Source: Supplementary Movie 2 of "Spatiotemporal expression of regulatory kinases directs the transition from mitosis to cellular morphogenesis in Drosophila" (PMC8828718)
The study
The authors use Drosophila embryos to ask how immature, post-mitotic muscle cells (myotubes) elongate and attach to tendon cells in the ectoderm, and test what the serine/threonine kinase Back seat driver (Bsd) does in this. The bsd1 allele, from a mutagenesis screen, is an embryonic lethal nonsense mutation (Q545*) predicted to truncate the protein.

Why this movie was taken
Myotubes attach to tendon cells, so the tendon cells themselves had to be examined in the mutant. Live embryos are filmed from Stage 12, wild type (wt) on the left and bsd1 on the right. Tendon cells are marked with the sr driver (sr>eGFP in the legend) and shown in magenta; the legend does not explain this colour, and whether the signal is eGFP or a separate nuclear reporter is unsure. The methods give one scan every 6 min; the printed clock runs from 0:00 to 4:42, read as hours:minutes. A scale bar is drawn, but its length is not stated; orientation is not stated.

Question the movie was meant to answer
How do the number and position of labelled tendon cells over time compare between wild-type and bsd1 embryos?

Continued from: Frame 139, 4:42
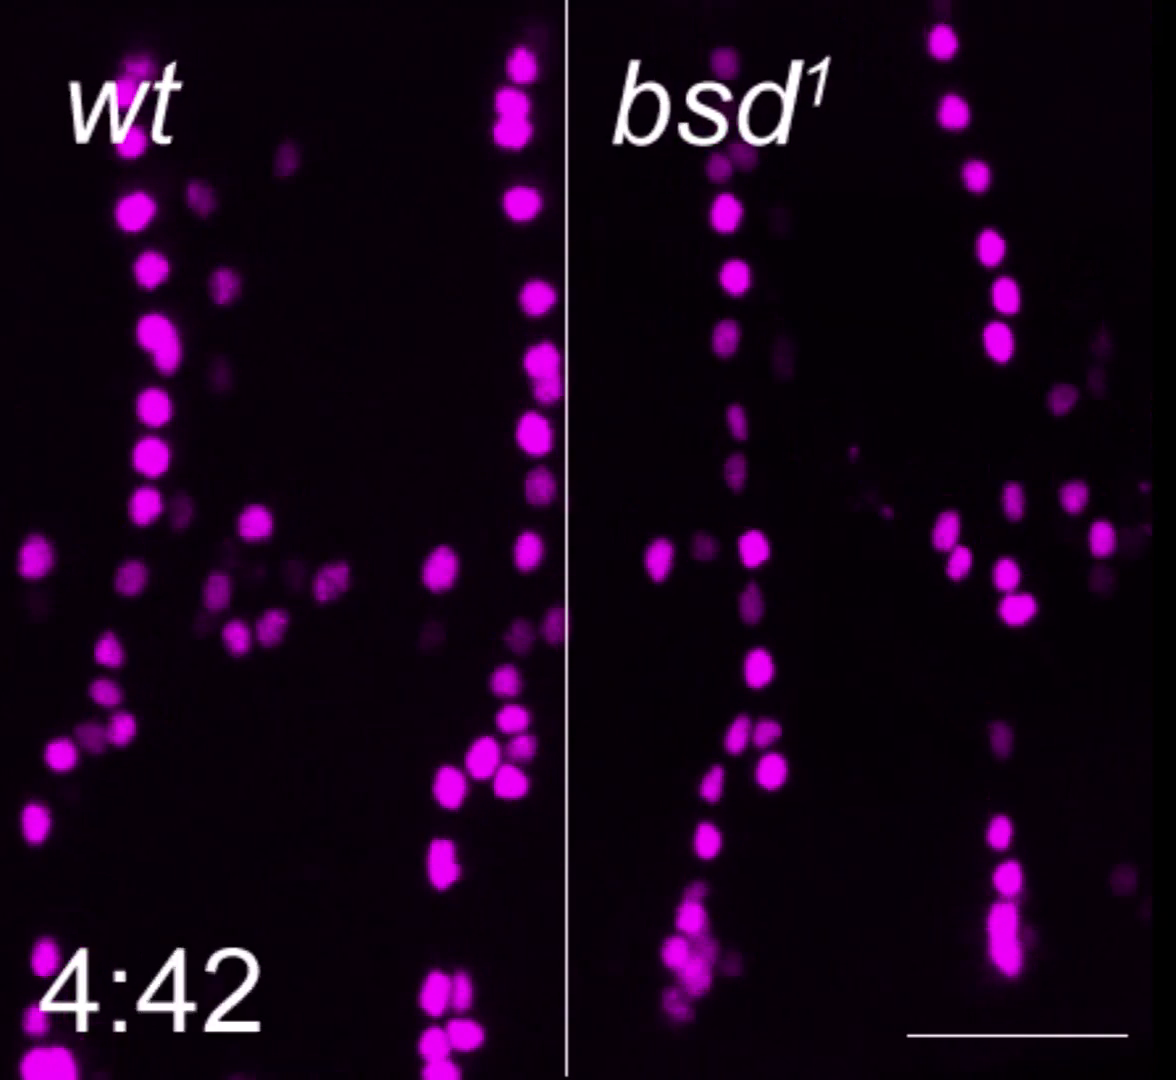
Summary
Tendon cells are ectodermal cells that, from other work, express Stripe under segmental patterning signals and later anchor myotubes. Here the sr-driven reporter marks them; muscles are unlabelled. At 0:00 wild type shows one faint pair, while bsd1 shows about fifteen unequal spots, probably because of a difference in staging or reporter timing. By 1:12 both ectoderms show segmentally spaced files. Until about 2:46 these fill mainly by cells brightening in place, without clear division, which suggests reporter accumulating in already patterned cells. Two bsd1 cells beside the middle file instead fade by about 2:00. Beside-file cells become clear in both, and by 3:30–4:12 wild type reveals an intersegmental group like one seen in bsd1. From about 3:06 the main layout is set and the epithelium mostly carries and strains it, but faint late cells keep appearing in both embryos to 4:42. Expansions in bsd1 at 3:42 and 4:18 each recoil within one scan, arguing against directed tendon-cell migration. Tiny bodies between mutant files fragment and fade but partly persist to 4:42.

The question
Partly answered. By 4:42 both embryos have segmental files, beside-file cells and intersegmental cells in comparable places, so bsd1 does not grossly lose or misplace tendon cells. The frames at 0:00, 2:46 and 4:42 show this best: unequal starts converge on similar patterns. Clearly visible labelled spots number about 1 in wild type and 16 in bsd1 at 0:00, 50 and 48 at 3:06, and 76 and 62 at 4:42; these include debris, and the two fields do not cover matched tissue. The match is not complete. The middle bsd1 file looks sparser, although one late cell enters its gap and wild type keeps a gap of similar length, and the intersegmental group seen in wild type is missing between the first two bsd1 files. Equal numbers are therefore not established: cells overlap, cross the field edges, vary with depth and are still appearing at the end, and only one embryo per genotype is shown. Tendon function is untested.

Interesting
1. Tiny bodies fragment between the first two bsd1 files, where the wild-type-like intersegmental group is missing at 4:42. Some tendon cells may have died there. Confidence is low: tilt could hide cells, another mutant interval contains both such bodies and such a group, and normal embryos also lose occasional mid-segment epidermal cells (PMC6231689). Test with caspase and Stripe staining in many embryos, and with genetic rescue.

2. The bsd1 epithelium expands and recoils between single scans (3:42–3:48, 4:18–4:24). This could be embryo tilt or elastic tissue strain; muscle contraction is less likely this early, since embryonic movements begin 14–16 h after egg laying (PMC11175612). That it is transient is fairly sure, its cause is not. Test with membrane and muscle markers, faster three-dimensional imaging and several mounted embryos per genotype.

3. Cells become detectable hours apart in both genotypes, some only after 4:00, while two bsd1 cells lose most of their signal between 0:36 and 2:12. Stripe may be switched on in staggered order and off again in some cells, or cells may differ in depth. Staggered detection and the fading are clear; changes in sr expression are only possible. Test with live sr transcription imaging, muscle markers or staged Stripe staining.

